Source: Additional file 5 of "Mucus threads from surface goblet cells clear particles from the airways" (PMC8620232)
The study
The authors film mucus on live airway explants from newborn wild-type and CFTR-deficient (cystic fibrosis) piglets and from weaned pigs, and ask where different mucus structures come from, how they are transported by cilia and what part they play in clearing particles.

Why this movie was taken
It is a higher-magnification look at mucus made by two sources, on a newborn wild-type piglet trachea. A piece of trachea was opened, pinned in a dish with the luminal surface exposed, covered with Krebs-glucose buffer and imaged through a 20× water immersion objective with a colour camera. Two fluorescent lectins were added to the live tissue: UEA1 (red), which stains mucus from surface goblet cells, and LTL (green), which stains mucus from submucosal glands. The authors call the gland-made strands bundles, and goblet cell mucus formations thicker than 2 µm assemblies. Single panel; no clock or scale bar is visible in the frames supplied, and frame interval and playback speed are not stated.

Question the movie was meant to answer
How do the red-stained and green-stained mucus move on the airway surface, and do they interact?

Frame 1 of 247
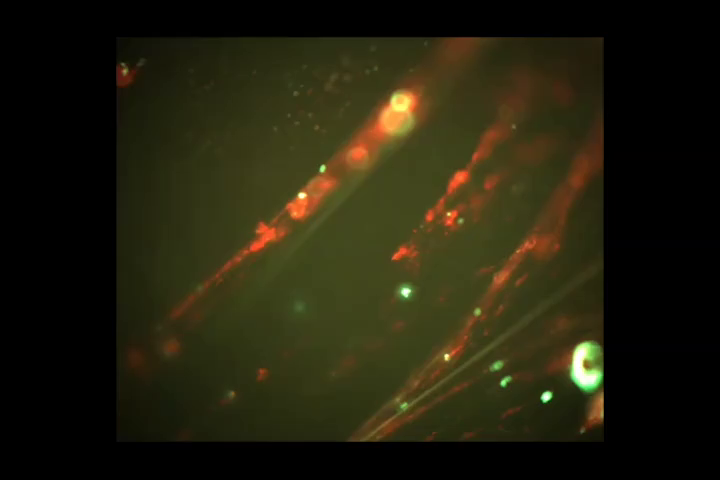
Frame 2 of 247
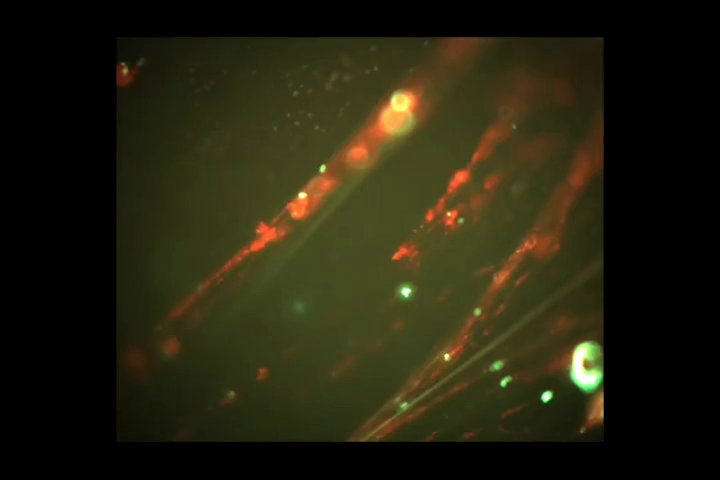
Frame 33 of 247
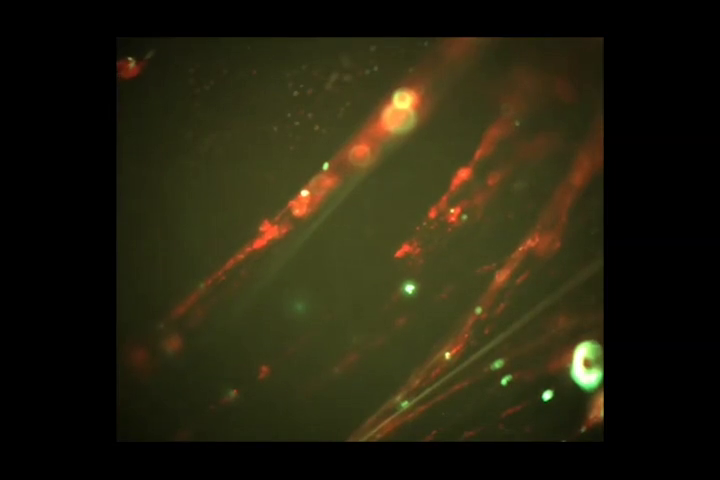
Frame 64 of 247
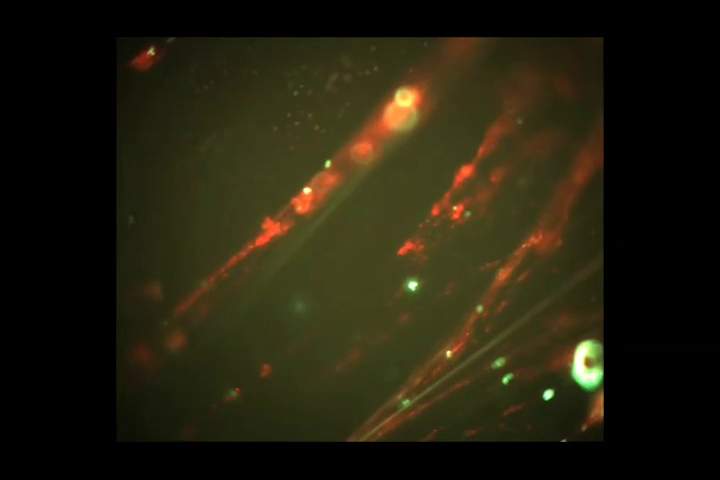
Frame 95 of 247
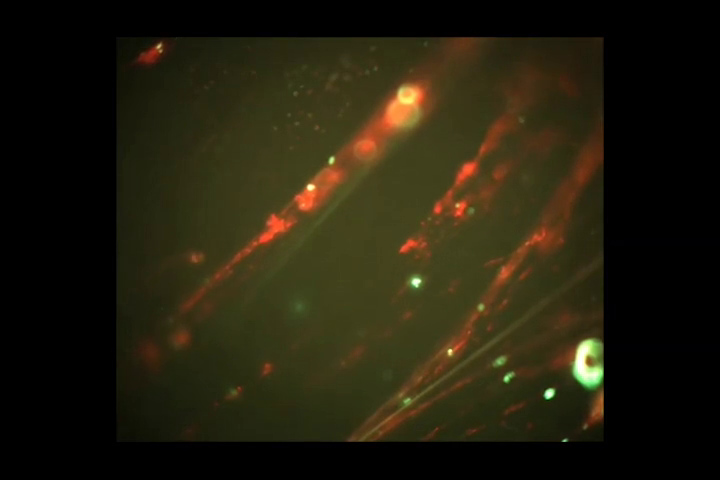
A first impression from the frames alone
Both mucus types fan out from one convergence, and displacement grows with distance from it. Seen: several UEA1-stained strands and straight LTL-stained bundles meet at almost the same place at the lower edge. Over the movie, LTL-positive spots close to the convergence move least, spots farther along move somewhat more, and the bend of the lowest assembly moves most. The bundle shifts sideways most at its downstream end. Inference: this gradient is what material drawn from a shared holding point would do, such as a gland duct opening or a common anchor just outside the field, with goblet cell mucus gathered onto gland strands there. It goes beyond the pairwise coupling discussed in the notes. Ciliary drive that strengthens downstream could give the same gradient.

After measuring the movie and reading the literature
Mucus fan mostly drifts together, with one step
Mucus strands in a pig windpipe narrow toward one spot, but most of the fan drifts equally far whatever its distance from that spot, and only the part of one strand beyond a bend moves farther, so the movie does not show strands held there.

The first reader saw red goblet cell strands and pale gland bundles spreading from a convergence, thought that motion grew with distance, and inferred a shared holding point. The convergence shape is there, one strand does move farther at its far end, and the rest of the claim does not hold.

The result that goes against my reading comes first. Along the lowest assembly, displacement rises: in 18 of 20 tracked points it correlates with distance (rho 0.81), and with all 20 still at 0.55. But the rise is a step. Eleven points below the bend moved 14-16 px with no detectable slope, and five beyond it moved 19-22 px with no further rise. A strand stretched evenly from the convergence should lengthen below the bend as well. Including the step, the fitted line reaches zero motion some 720 px upstream, far outside the field.

Elsewhere the fan moves together. Of 45 points, 38 moved 12-18 px and displacement was unrelated to distance (rho 0.07). The 27 points off the assembly gave -0.16. The seven LTL spots, which the reader named, gave -0.54, not significant. The straight bundle shifted sideways by 4.0-5.2 px at eight positions where rigid motion predicts 4.2 px; nearest the apex the ridge match was ambiguous and one reading was only 0.5 px. Stage drift is unlikely, since 21 speckles stay fixed and their pattern is not shared with movie 6. The same tracking finds a gradient in the upper main assembly, which runs the other way.

A bright clump at the bend moved 31 px, as fast as neighbouring red assemblies. Faster mucus joined to the strand there could draw its far part onward. That is inference.

The paper's 6-min panel extends beyond this file. Four fan landmarks, read by eye, moved by similar amounts there (193-210 zoomed px), the nearest to the apex hardly less. It crops off the region beyond the bend, so it does not test the step.

What is seen is common motion of most of one fan and a step on one strand. Linkage, anchoring and cause are untested: cutting, a low-magnification search for a gland opening and a bead map would be needed. Payout from a distant opening remains possible. No usable second fan was found in three other movies.

Uneven speed along strands, and the argument against holding at one end only, were published by this group and later modelled; duct anchoring with recoil is known in CF pigs. Interest is low.

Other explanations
1. Strands stretched from a holding point at or just outside the edge (about 5%). For: convergence; assembly-wide rho 0.81 in 18 points. Against: 11 points below the bend are flat, extrapolated zero lies about 720 px upstream along the assembly even with the step included, and 7 LTL spots show no increase.

2. Steady payout from a gland opening outside the field, without stretching below the bend (about 12%). For: bundles come from glands. Against: no opening in view. Not excluded; the movie cannot test it.

3. Ciliary drive strengthening downstream (about 7%). For: could produce the step at the bend. Against: no rise in 27 off-assembly points. No bead map exists here, so untested.

4. Stage drift (below 2%). Against: 21 fixed speckles.

Missing decisive tests, none possible from the file: low-magnification search for an opening, cutting for recoil, bead map of flow.

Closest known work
Nearest: PMC5596833 (opened at passages). Five points along individual bundles had very variable speeds, and the authors conclude the bundles are not only anchored in one end. Same: uneven motion along a piglet strand, and doubt about a single holding point. Left as new: only that this fan is mostly uniform with one step, in one field.

PMC10661087 (opened at passages): bundles retained at unpredictable points; a sticking model. Differs: reorientation of single strands.

PMC9060506 (opened at passages): strands anchored at gland ducts, stretched by cilia, recoiling in CF pigs. This is the reader's proposed mechanism; no recoil was identified here.

PMC7541087 (not opened, abstract): gland strands matter for transport.

PMC8620232 (source, opened): goblet cell mucus gathers on bundles.

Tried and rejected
My own first conclusion that there is no gradient anywhere was too strong and is withdrawn: the assembly-only test shows a step. Also tried: points within 200 px (n=26, rho 0.25, p 0.22); row-by-row ridges, too patchy to fit an apex (23); camera-dirt test (37); movie 4 as an anchored control, unusable because of jitter and slippage (30). The earlier reading that the gradient came only from the fast clump is narrowed: five strand points beyond the bend also move farther.

